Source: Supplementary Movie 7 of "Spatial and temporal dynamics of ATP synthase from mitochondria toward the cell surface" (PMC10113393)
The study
The authors ask how ATP synthase, normally a mitochondrial enzyme, comes to be found on the surface of cultured human cancer cells, using proteomics, gene expression data, super-resolution imaging and live-cell imaging.

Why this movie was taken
It belongs to a live assay of contact between mitochondria and the plasma membrane. A549 lung cancer cells were transfected with MOM-GFP, which is GFP carrying the outer mitochondrial membrane targeting sequence of TOM70 (green). The plasma membrane was stained with CellMask Deep Red (by elimination, the magenta here). A bright-field image (grey) is overlaid to help locate nuclei and cell edges. Single panel, Zeiss LSM780 confocal; the methods state recording at 2 frames per second. No clock or scale bar is visible in the frames provided; the real duration of this file is not stated. No drug treatment is mentioned. In the analysis, the GFP brightness of individual mitochondria near to and far from the cell boundary was followed over time.

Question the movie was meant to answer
How do the position and GFP signal of labelled mitochondria change over time, and does this depend on their distance from the plasma membrane?

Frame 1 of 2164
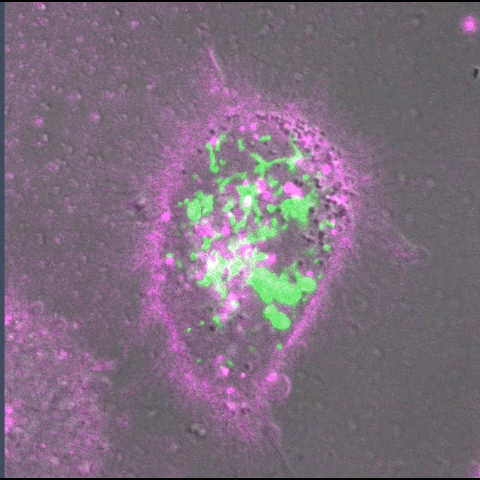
This A549 lung cancer cell carries MOM-GFP, anchored by the TOM70 targeting sequence in the outer mitochondrial membrane, so the reporter shows where mitochondria are and how much tagged membrane each holds, but not whether they make ATP. In cultured cells generally, kinesin moves mitochondria outward along microtubules and dynein moves them inward, while fusion and fission reshape them; the assay asks whether those reaching the plasma membrane linger there and change in GFP.

At the start, most mitochondria lie in the cell interior, with only a few small ones near the edge. Short rods and a branched tubule show that part of the network keeps its normal shape, but the large, smooth masses are probably clustered or swollen mitochondria, perhaps because heavy expression of an outer-membrane anchor makes them stick together. Their signal may be near saturation, which would hide brightness changes.

CellMask outlines the cell border, and also fills internal spots, probably endosomes that have already taken up dyed membrane. Overlap with GFP in the cell centre therefore need not mean contact with the cell surface. Thin processes still extend from the cell, and one rounded protrusion near its lower end could be a bleb. The neighbouring cell shows no GFP, so it is probably untransfected.

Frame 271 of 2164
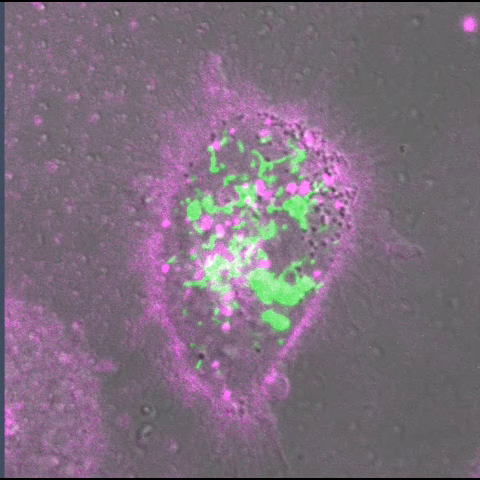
The mitochondria are extending thin tubules from clusters that themselves hardly move. The large mass nearest the cell edge grows a curved tubule and later a short tip toward the plasma membrane. A cluster beside the vesicle-rich cytoplasm sends out another, and the dense central group sends one toward the opposite edge. Such narrow, directed extensions probably reflect motors pulling membrane along microtubules. The clusters also touch: the smaller mass below bridges to the large one midway to late in the interval, then lets go. Outer-membrane adhesion or brief fusion could do this, but the bridge does not last.

One small mitochondrion stays close to the border, next to a CellMask spot, but confocal resolution cannot prove membrane contact. Another sits by the border below the smaller mass and dims by about a third while hardly moving, so focus or its own shape can change GFP without any change in distance from the edge.

The CellMask-filled compartments shift more freely, as expected of endosomes. One overlaps the tip of the large mass and then separates, so this overlap was transient. The cell outline holds, except that its upper process becomes broader. The rounded protrusion persists, making a rapidly cycling bleb less likely.

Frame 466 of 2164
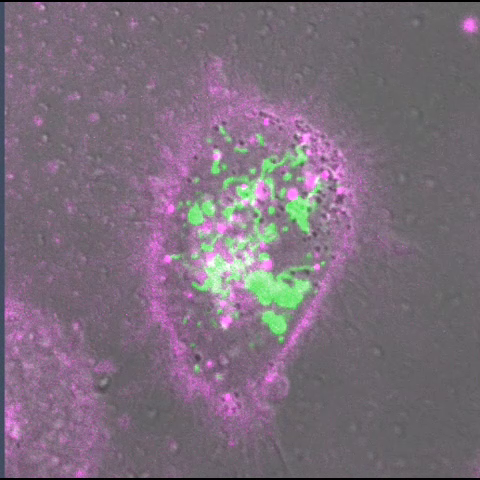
The mitochondria keep remodelling without a net move to the plasma membrane, as tubules lengthen in one place and break or shorten in another. The large mass's short tip lengthens toward the edge early on, then detaches as a short rod that moves off along the border and fades, probably leaving focus. This looks like fission of a stretched tip; in other cells, pulling force makes such tubules extend from mitochondria and then disconnect [PMC10998583]. The mass's curved tubule meanwhile straightens and lengthens until its end lies beside a CellMask spot near the border. The tubule from the central group toward the opposite edge shortens and bends, so peripheral approaches are not necessarily stable.

The smaller mass below becomes more clearly two-lobed, with one lobe reaching toward the large mass; this is reshaping, not proven fusion or fission. The small mitochondrion by the border beneath it brightens again without moving far.

Near the opposite border, the small mitochondrion is still there and now points end-on at a CellMask spot. Another, deeper in the cell, keeps a CellMask spot at its tip throughout, so not all such pairings are transient. These could be mitochondrion–endosome contacts, but chance overlap remains possible. GFP shows no clear position-dependent change.

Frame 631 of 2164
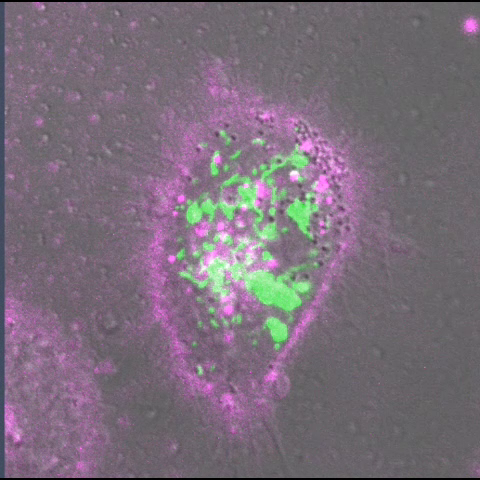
The mitochondrial clusters are rounding up and shifting their tubules, but none settles at the plasma membrane. The large mass draws its lobes into a smoother, longer body, leaving one dimmer lobe partly set apart toward the edge, and the smaller mass below loses its two-lobed shape. The lobe that reached toward the large mass is gone and the gap has widened, so that approach did not lead to lasting fusion. Membrane tension or tighter packing could explain the rounding.

Tubules keep reversing: the central group extends one toward the edge again, while the cluster beside the vesicles pulls in its upper tubule and sharpens its lower tip.

The CellMask spot leaves the large mass's tubule early, yet the tubule stays, so it was not held there by that partner. Near the opposite border, the small mitochondrion turns and a visible gap opens between it and its CellMask spot, though they remain neighbours; that fits loose proximity better than a firm tether. The deeper pair still overlaps, so attachment remains possible there.

Small mitochondria below the central group become clearer, possibly by entering the focal plane, so GFP changes here need not mean altered MOM-GFP content.

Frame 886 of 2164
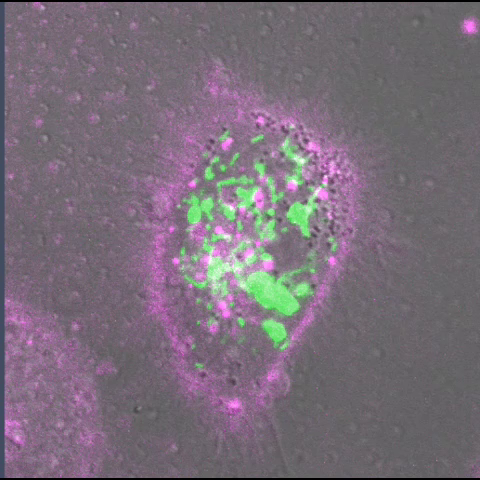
The mitochondria are breaking as well as stretching. The group above the vesicle-side cluster thins along its side tubule, which snaps early in the interval; both ends draw back and the group becomes a slimmer, branched body. Recoil from the gap suggests the tubule was under tension, and fission is the likely cause. The cluster beside the vesicle-rich cytoplasm reverses its earlier retraction, growing an upper tubule whose outer part overlaps CellMask-stained compartments, probably under motor pull.

The edge-facing lobe of the large mass also separates: it rounds up early with a gap along most of its side, and then sends out short, changing tips.

Near the plasma membrane, small GFP-bearing pieces appear late beside a CellMask spot at the vesicle-side border. A short rod appears at the edge below the lower mass and moves up along the border to lie beside it. These could have entered focus rather than travelled outward, and neither shows lasting contact.

The deeper mitochondrion loses its CellMask spot early. The pair near the opposite border meets, parts clearly and closes again, weakening the case for stable tethering. GFP shows no consistent brightening or dimming with distance from the edge.

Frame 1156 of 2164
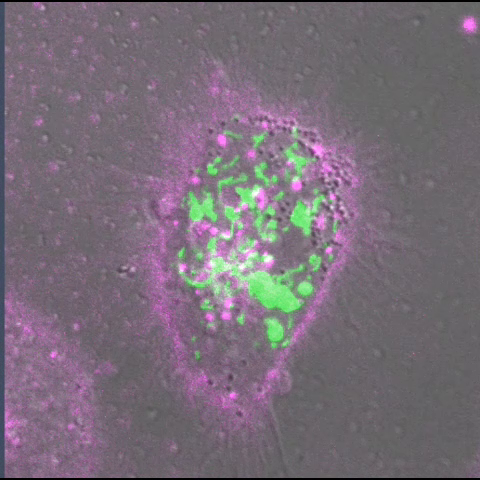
The mitochondria near the vesicle-rich side are now travelling as well as reshaping. Midway through the interval, a long, thin mitochondrion curves between the cluster there and the tubule of the large mass, then gathers within the next few sampled moments into a compact, looped body near that tubule's tip. It is probably carried along a microtubule and then released from tension. It moves along the border rather than into it.

Beside the large mass, the separated lobe loses its short tips and settles into a smooth sphere early, and stays so. Its GFP rises by only a few percent as it rounds, too little to show added MOM-GFP. The short rod stays next to the edge by the lower mass through the interval, with a small round mitochondrion close by; such a stay is lasting proximity, though tethering is unproven.

Near the opposite border, a CellMask spot comes to overlap the end of the central group's curved tubule and stays there, while two clusters above draw together; fusion is unresolved. GFP still follows no consistent pattern with distance from the edge.

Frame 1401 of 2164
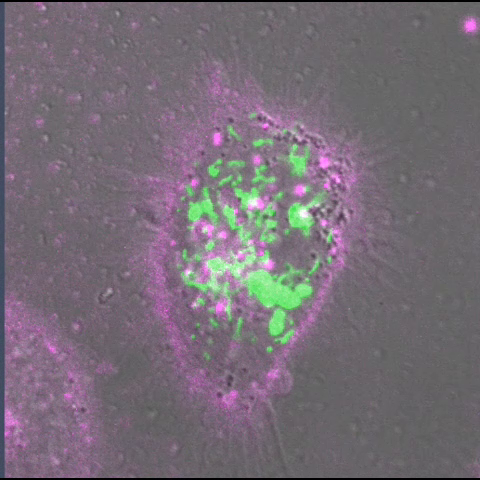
The large mitochondrial mass is regaining contact with its spherical neighbour. The gap between them narrows through the middle of the interval, and by the end the sphere forms a continuous-looking lobe pointing toward the plasma membrane. The lower mass also moves up until it almost touches them. Outer-membrane adhesion or fusion could explain the joining; exchange of matrix contents, which would show full fusion, is not reported by MOM-GFP. The earlier rounding of the sphere therefore did not mark lasting separation.

At the adjacent border, the tip of the large mass's tubule meets the looped mitochondrion early on and looks continuous with it, then a gap opens: the loop is left as a thin rod running beside the edge, and the tubule shortens. This was a brief touch or a fusion quickly undone. By the lower mass, the short rod lengthens alongside the membrane, extending that approach without showing a tether.

Next to the vesicles, a CellMask compartment moves up to the mitochondrial cluster and then overlaps it. The very bright patch there is combined signal, not evidence of a GFP rise. Contact is possible, but so is stacking in depth. GFP still shows no clear dependence on distance from the edge.

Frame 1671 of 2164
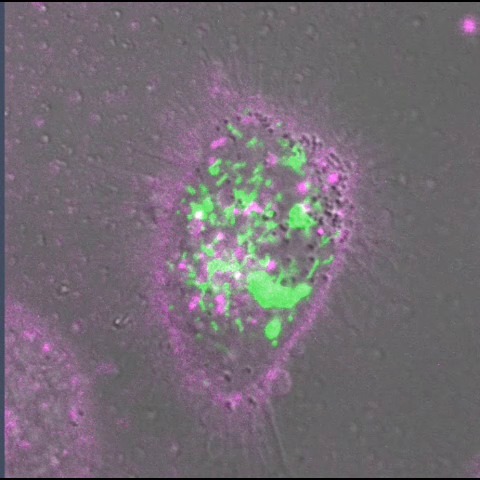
The large mitochondrial mass is consolidating: the grooves between its lobes disappear early in the interval, and the former sphere becomes the tapered end of one smooth crescent. The lasting loss of these boundaries fits membrane merging better than brief touching, although tight adhesion and saturated MOM-GFP could look the same. The lower mass does not join; it withdraws, its gap reopens and it rounds up. The short rod beside it leaves the plasma membrane early and breaks into small pieces against the mass, one of which then moves about between the two masses, so that approach too was temporary.

Along the vesicle-side border, the thin rod stays and lengthens, reaching from beside the large mass toward a small mitochondrion next to the edge. Late on a second rod among the vesicles above it stretches until it points to the membrane, then draws back. Both are probably drawn along microtubules, but contact is unproven.

A CellMask compartment moves up to the cluster near the opposite border and overlaps it at the end. The earlier overlap by the vesicles has lasted, making attachment there somewhat more plausible, though stacking in depth remains possible. GFP again shows no consistent dependence on distance from the edge.

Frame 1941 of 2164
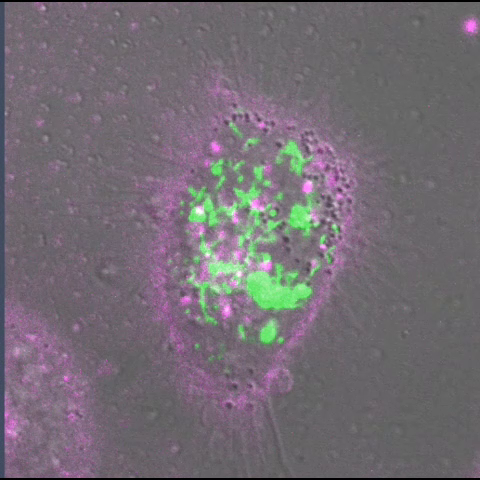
The mitochondria along the vesicle-side border keep exchanging positions and shapes. The rod beside the large mass shortens, lengthens toward the edge again, then gives way to short, bent pieces near the plasma membrane and among the vesicles. Motor transport and fission could both produce this, but sharper vesicles suggest a focal shift that may also reveal pieces already there.

On the opposite side, the central group extends a long tubule toward the cell's lower part early on and largely keeps it, a more durable extension than most before. The large mass regains a rounded lobe at its border-facing end and sprouts short tubules inward, which weakens my earlier reading that lost grooves favoured membrane merging. Midway, a short rod just below it gives way to a thin tubule continuous with its underside and pointing toward the membrane, by docking or new growth; this has nearly gone by the end.

Beside the vesicles, the CellMask compartment slides to the cluster's rim and dims, so the full overlap was not permanent. Near the opposite border, another shifts to its cluster's rim and later overlaps it again, so proximity lasts without proving attachment. GFP still shows no consistent dependence on distance from the edge.

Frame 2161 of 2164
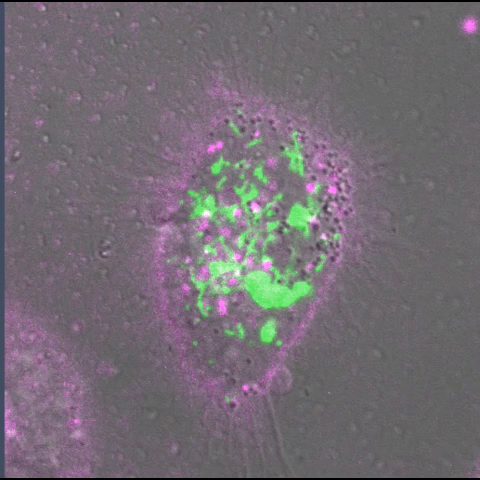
The mitochondria end the movie still extending and withdrawing tubules around bodies that have barely moved. The central group's long tubule keeps its reach for most of the interval, then shortens late into a small hook, so what I called a more durable extension was only slower to reverse. Meanwhile the group above the vesicle-side cluster stretches a thin tip toward the upper border and keeps it, probably under motor pull.

Beside the large mass, the short, bent pieces give way to one curved rod near the edge. The mass keeps its border-facing lobe, while its inward tubules shrink or leave focus. At the cell's lower end, a small mitochondrion travels outward in the second half of the interval, passes over a CellMask spot, reaches the margin and stops there until the end. It looks somewhat brighter at rest, but less motion blur or better focus could explain that.

CellMask compartments remain at two clusters, making lasting association plausible but not proving attachment. Overall, individual mitochondria approach the plasma membrane and mostly leave again, with no consistent GFP difference; saturation and focal shifts could hide one, so it needs the authors' single-mitochondrion measurements.

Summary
Mitochondria in this A549 cell keep changing shape and reaching outward while their bulk stays in the interior; motors pulling on microtubules probably drive this. MOM-GFP marks their outer membrane. No clock is shown, so times are frame numbers (about 18 minutes only if every frame was recorded at 2 per second).

At frame 1, short rods and a branched tubule coexist with large, smooth masses, probably clustered or swollen mitochondria. Near 310 the tip of the largest mass detaches and moves along the border, and by 466 its tubule ends beside a CellMask spot. Near 715 a tubule deeper in the cell snaps and recoils. One lobe of the mass has separated by about 720 and is a smooth sphere by 1156. By 1671 the sphere has rejoined a smooth crescent, and rods angle toward the membrane. At 2161 the crescent has a rounded border-facing lobe again. CellMask-filled compartments, probably endosomes, repeatedly meet and leave mitochondria.

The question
This movie answers the question partly. Position is the clearer half: small mitochondria and tubules approach the plasma membrane and usually withdraw or move along it, while large clusters hardly move. Two stay longer: a small round mitochondrion is found close to the border below the lower mass at almost all times, and another travels to the cell's lower margin between about 2050 and 2130 and remains. The authors' caption describes outer membrane–plasma membrane fusion; I saw approach, but no GFP visibly spreading into the border, and confocal resolution cannot settle contact.

For GFP, distance explains little. Over 936 sightings of small labelled objects, brightness followed object size (rank correlation 0.54) but hardly distance from the edge (0.16 overall, −0.03 to 0.17 within a size class). The near-border mitochondrion dimmed to about 60% and recovered by 480 while hardly moving, so focus or shape alone can change the signal. Saturation, overlap with CellMask and focal shifts could hide a real difference, so the GFP half needs the authors' single-mitochondrion traces. Nothing here shows ATP synthase reaching the surface.

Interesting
The smooth masses persist from frame 1 to 2161, with one lobe separating and rejoining. This could be outer-membrane adhesion caused by heavy MOM-GFP expression, or true fusion. The companion inner-membrane movie shows mostly thread-like mitochondria, which fits an effect of this reporter or of this cell. I am moderately confident in adhesion. Test with low expression, a photoactivatable matrix marker and electron microscopy.

CellMask compartments sit at two clusters late in the movie (1671, 2161). This could be mitochondrion–endosome contact, which in other cells can pass sterol [PMC8076251]; confidence is low because stacking in depth looks the same, and the pair near the opposite border parted. Test with Rab5, Rab7 or LAMP1 markers, z-stacks and a split-GFP contact reporter.

CellMask at the cell border falls by about 43% by 2161, while dyed debris on the glass falls by about 45% and the neighbouring cell by about 27%. Debris cannot take up dye, so bleaching is the likelier cause, though a focal shift may add to it. Round vesicles on one side remain prominent and could be lipid droplets or the lamellar bodies known in A549 cells. Test with reduced illumination, and BODIPY or ABCA3 labelling.

